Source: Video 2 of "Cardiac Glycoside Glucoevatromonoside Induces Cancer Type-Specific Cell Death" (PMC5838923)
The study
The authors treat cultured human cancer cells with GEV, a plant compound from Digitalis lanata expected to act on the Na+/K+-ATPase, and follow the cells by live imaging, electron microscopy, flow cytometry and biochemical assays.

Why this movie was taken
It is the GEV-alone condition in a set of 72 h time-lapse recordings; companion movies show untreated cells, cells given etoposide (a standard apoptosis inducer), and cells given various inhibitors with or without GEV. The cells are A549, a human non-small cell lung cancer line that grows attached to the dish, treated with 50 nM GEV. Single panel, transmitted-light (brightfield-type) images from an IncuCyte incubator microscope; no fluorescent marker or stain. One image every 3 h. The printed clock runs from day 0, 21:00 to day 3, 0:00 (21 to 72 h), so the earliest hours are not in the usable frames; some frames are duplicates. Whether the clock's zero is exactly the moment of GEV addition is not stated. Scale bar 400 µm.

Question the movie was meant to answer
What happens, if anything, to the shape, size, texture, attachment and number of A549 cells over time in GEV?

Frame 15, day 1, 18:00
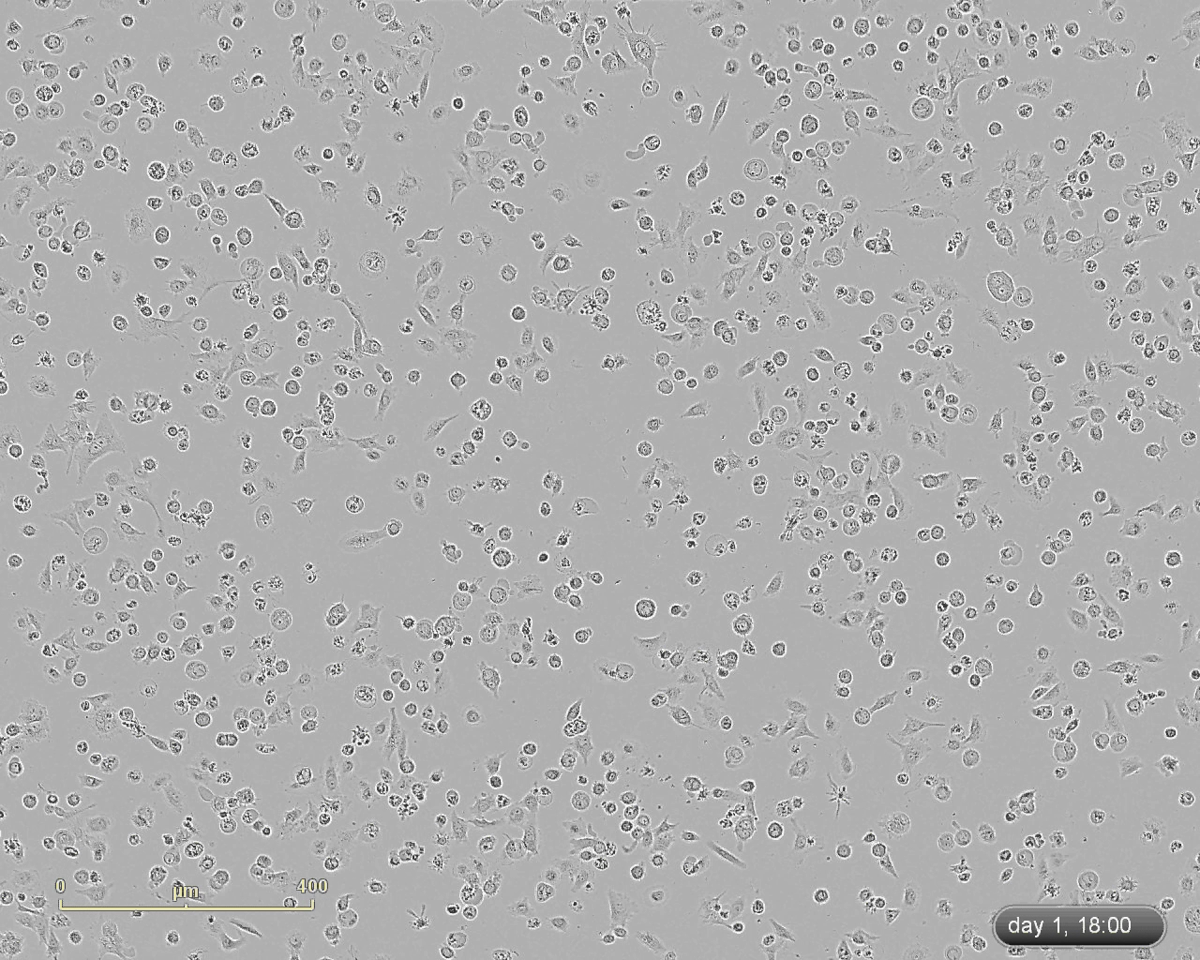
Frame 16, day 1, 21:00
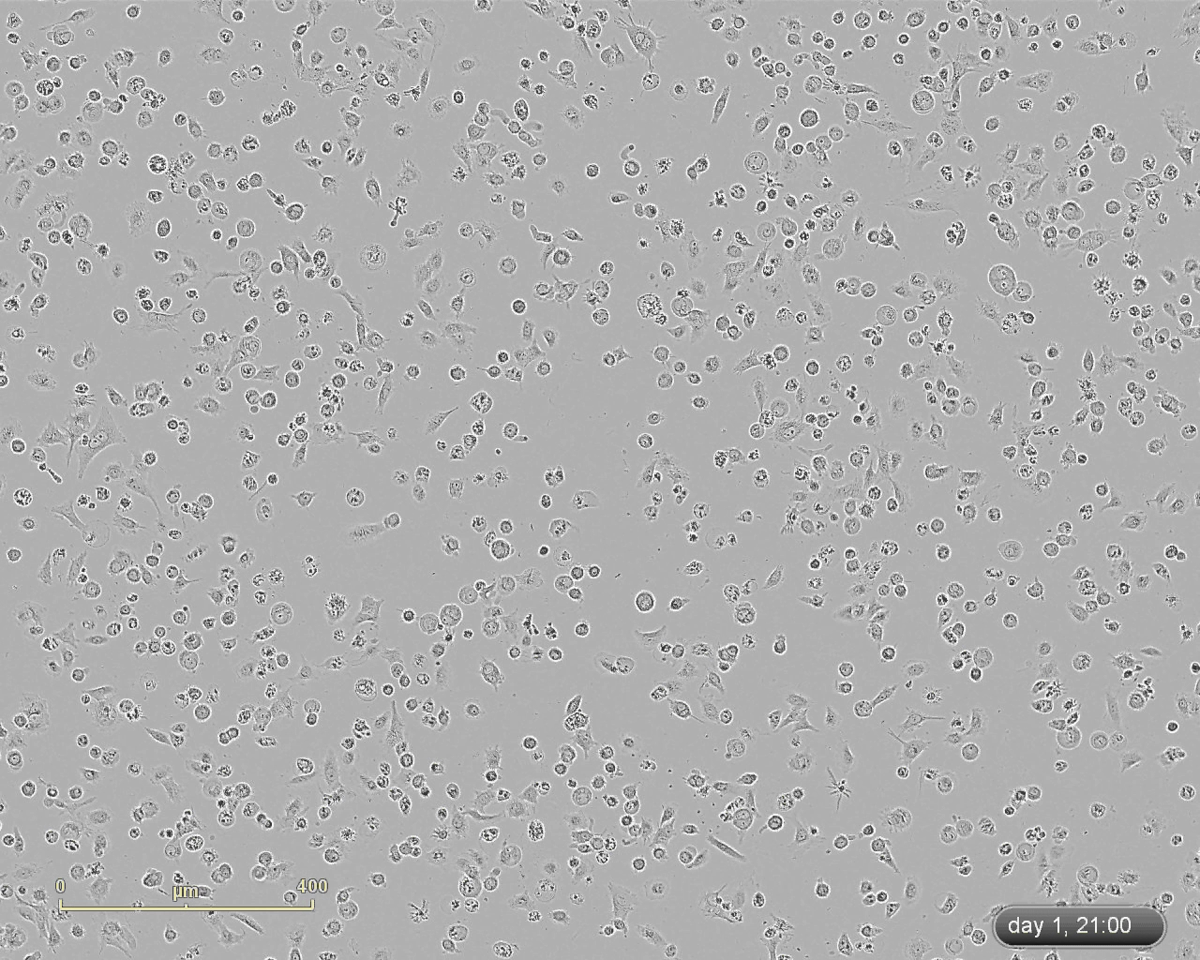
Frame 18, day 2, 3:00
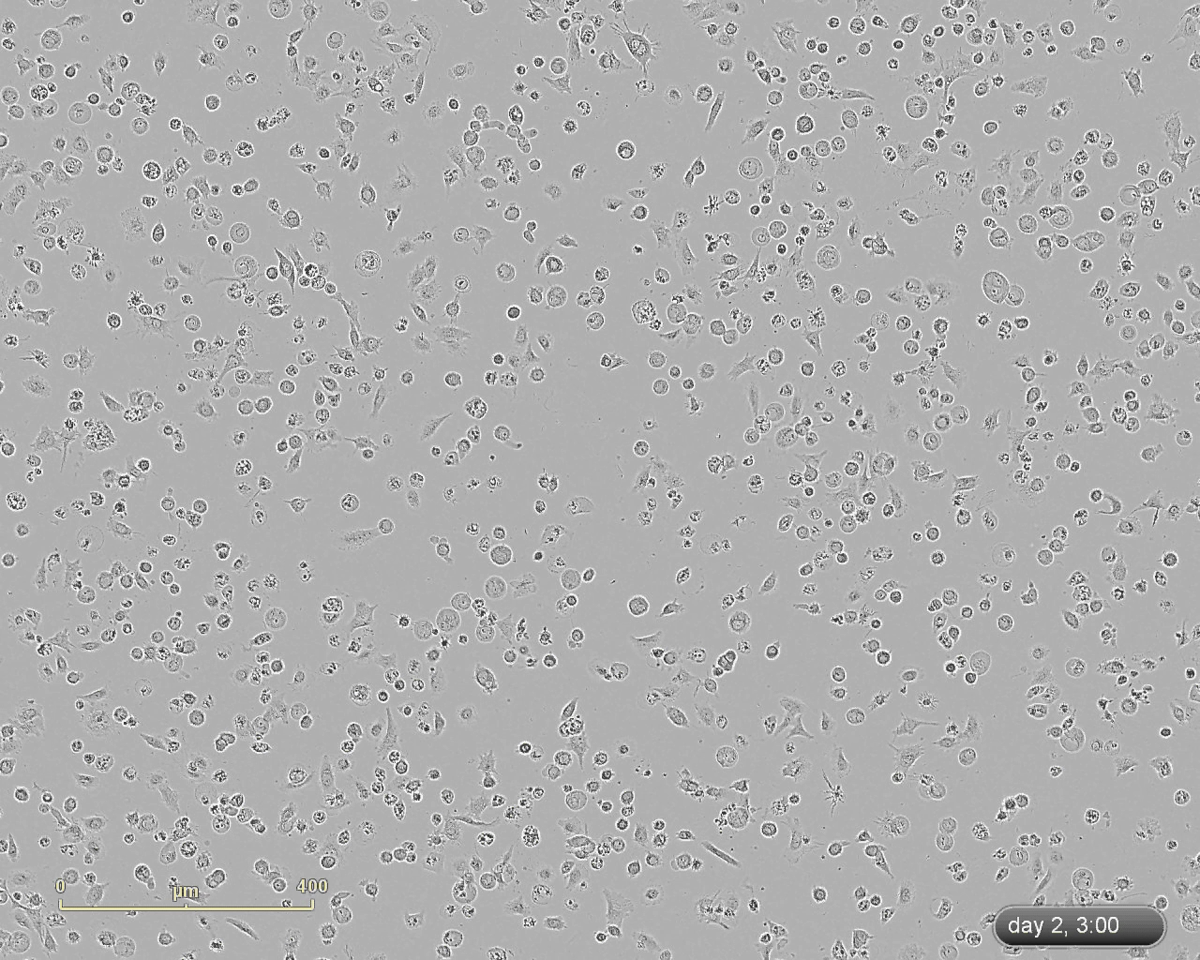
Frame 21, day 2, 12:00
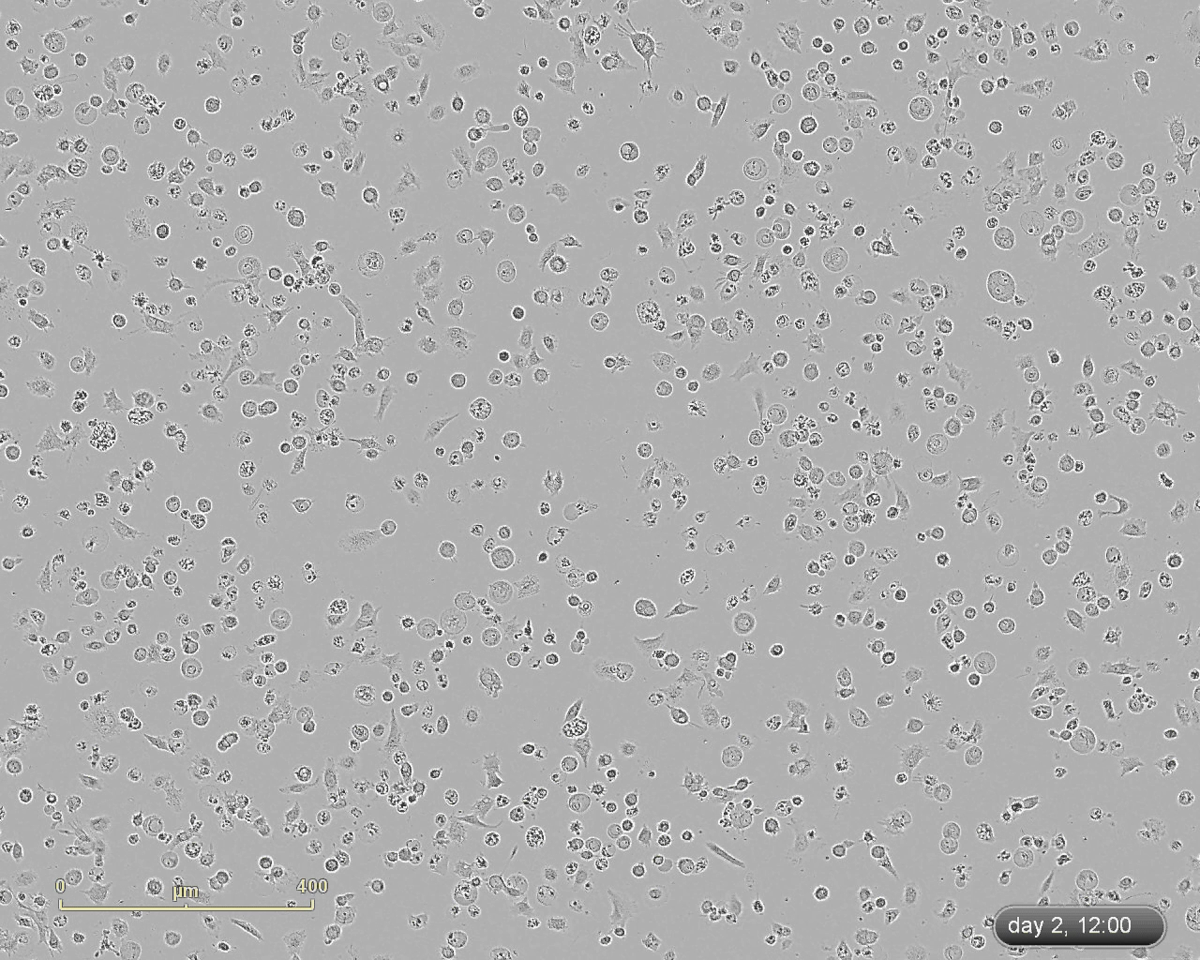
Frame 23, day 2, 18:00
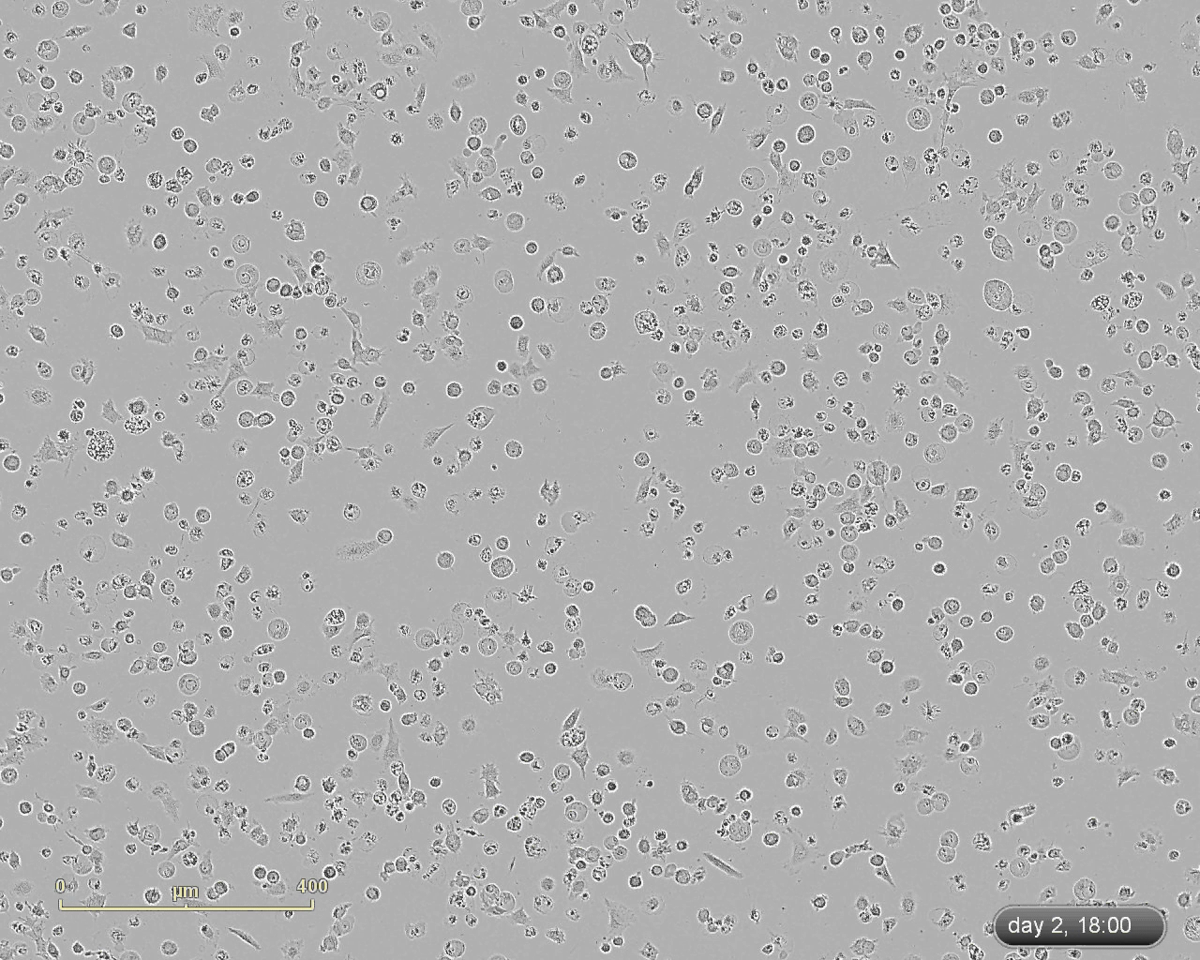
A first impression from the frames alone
A swollen cell holds a constant size for about 21 h, then fails within one 3 h interval. Seen: a disc stays about 38 µm wide from frame 15 to frame 22 and is a thin envelope by frame 23 (width from the earlier notes). Other discs also persist for many hours, and several give way between frames 22 and 23. Steady osmotic inflation until bursting would predict continued widening. Inference: the cell probably reaches a volume plateau, and a separate event such as active membrane permeabilisation, ATP exhaustion or cortex failure then breaks it. NINJ1-type rupture is one untested possibility.

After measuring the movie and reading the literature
Few swollen cells plateau before failing; most widen
Lung cancer cells given a sodium-pump poison swell into discs that turn into faint outlines within 3 hours; 9 of 14 trackable cells were still widening just before this, and only 4 of 14 had held a steady width for 12 hours or more.

The claim as a general rule fails: most cells were still widening when they failed, 9 of 14 in this movie and 9 of 12 with GEV + zVAD. The tests that would show a separate breaking event, namely volume from height, dye entry and ATP or NINJ1 status, cannot be run on these movies.

Cardiac glycosides block the Na+/K+-ATPase, and human cells respond by swelling. The first reader described a disc holding about 38 µm for 21 h and then becoming a thin envelope. Two discs match, each only partly. Disc B stays 35-37 µm over frames 15-22; by frame 23 its contents have collapsed to one side, but the outline keeps its width, edge strength and halo. Disc A does become a faint envelope at frame 23, but it had grown from 29 to 39 µm in the same period. The headline appears to join the plateau of one cell to the envelope of another.

A wider survey still finds the described sequence. Four of 14 cells held a steady width for 12-24 h and then turned to ghosts; (677,318) is the cleanest, 31-33 µm over frames 13-20. In GEV + zVAD at most one of 12 did so. Ghosts were picked by eye and short tracks cannot show plateaus, so the proportions are approximate. Width at failure ran from 30 to 39 µm while some discs of 36-40 µm survived, so there is no single critical width.

Several cells do change between frames 22 and 23. Overall loss there, 7 of 36, resembles neighbouring intervals, focus is steady, and the excess of clean ghosts does not survive correction.

Oncosis with a variable approach to failure is the best explanation. That ghosting means membrane failure is inferred. In disc B the shell could have been leaky already or still intact. NINJ1, ATP loss and cortex failure are untested.

The paper reports increased volume, edema and a 'rapid evolution after cell death commitment'. Figs 2 and 3 and Supplementary Figs 3 and 4 show population measures and stills, with no single-cell course. The core inference is already in print: a review I opened cites ouabain-treated MDCK cells whose rupture was not caused directly by swelling, and NINJ1 work shows swelling triggers oligomerisation while permeabilisation needs more. What is left as new is a measured multi-hour width plateau in 4 of 14 A549 cells, a modest extra case.

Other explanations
1. Swelling continues until failure: fits 18 of 26 ghosting cells; does not fit the 4 plateau cells in width. About 50% as the account for most cells.
2. The disc is already permeable in the plateau and the 3 h change is collapse of nucleus and contents: fits disc B and disc D (917,115), where the outline stays 36 µm while contents change. Not excluded; about 30% for such cells.
3. Constant width while height rises: not testable here; plausible.
4. NINJ1-type rupture: compatible, untested; about 25%.
5. ATP exhaustion: untested; the abstract of PMC8133365 reports raised ATP in glycoside-treated A549/NSCLC cells, against it at least early; about 15%.
6. Focus, stage or splice artefact at 22-23: rejected.
7. Shared trigger at 22-23: not significant after correction.

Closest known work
Nearest opened: PMC7498651 (passages), a review citing Platonova et al. 2011 (not opened): ouabain-treated MDCK cells swell about 30-40% before detachment, LDH release in hypo-osmotic cells begins near 5-fold, so rupture 'was not induced directly by cell swelling'. Same core inference; differs in cell type and time scale. New here: only the measured multi-hour width plateau in 4 of 14 A549 cells.
PMC10657445 (opened passages): swelling triggers NINJ1 oligomerisation and permeabilisation needs a further mechanism; MEFs, no glycoside in the passages returned.
PMC10307626 (opened passages): NINJ1 rupture as an active process.
PMC5838923 (source, opened passages): swelling and rapid late degeneration, no single-cell course.
Abstract only: PMC9754625 (glycine and NINJ1), PMC12779560 (SIGLEC12 loss, ballooned cells), PMC4190379 (ouabain hybrid death), PMC8133365 (A549 with cardenolides), PMC6994697 (quantitative phase of lytic death); checks.

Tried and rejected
First ring fit had wrong start coordinates; replaced. A first scan gave no output; a control scan stopped after the main movie. Automatic losses include motion and overlap, so they are not counted as failures. Synchronised failure at 22-23 was tested and not accepted. Widening at the moment of failure (all 16 read 1-7 µm larger afterwards) is not claimed: ghost edges score low and the search window was biased outward. Persistence as a general rule was tested in GEV + zVAD and came out against it: 9 of 12 widening.

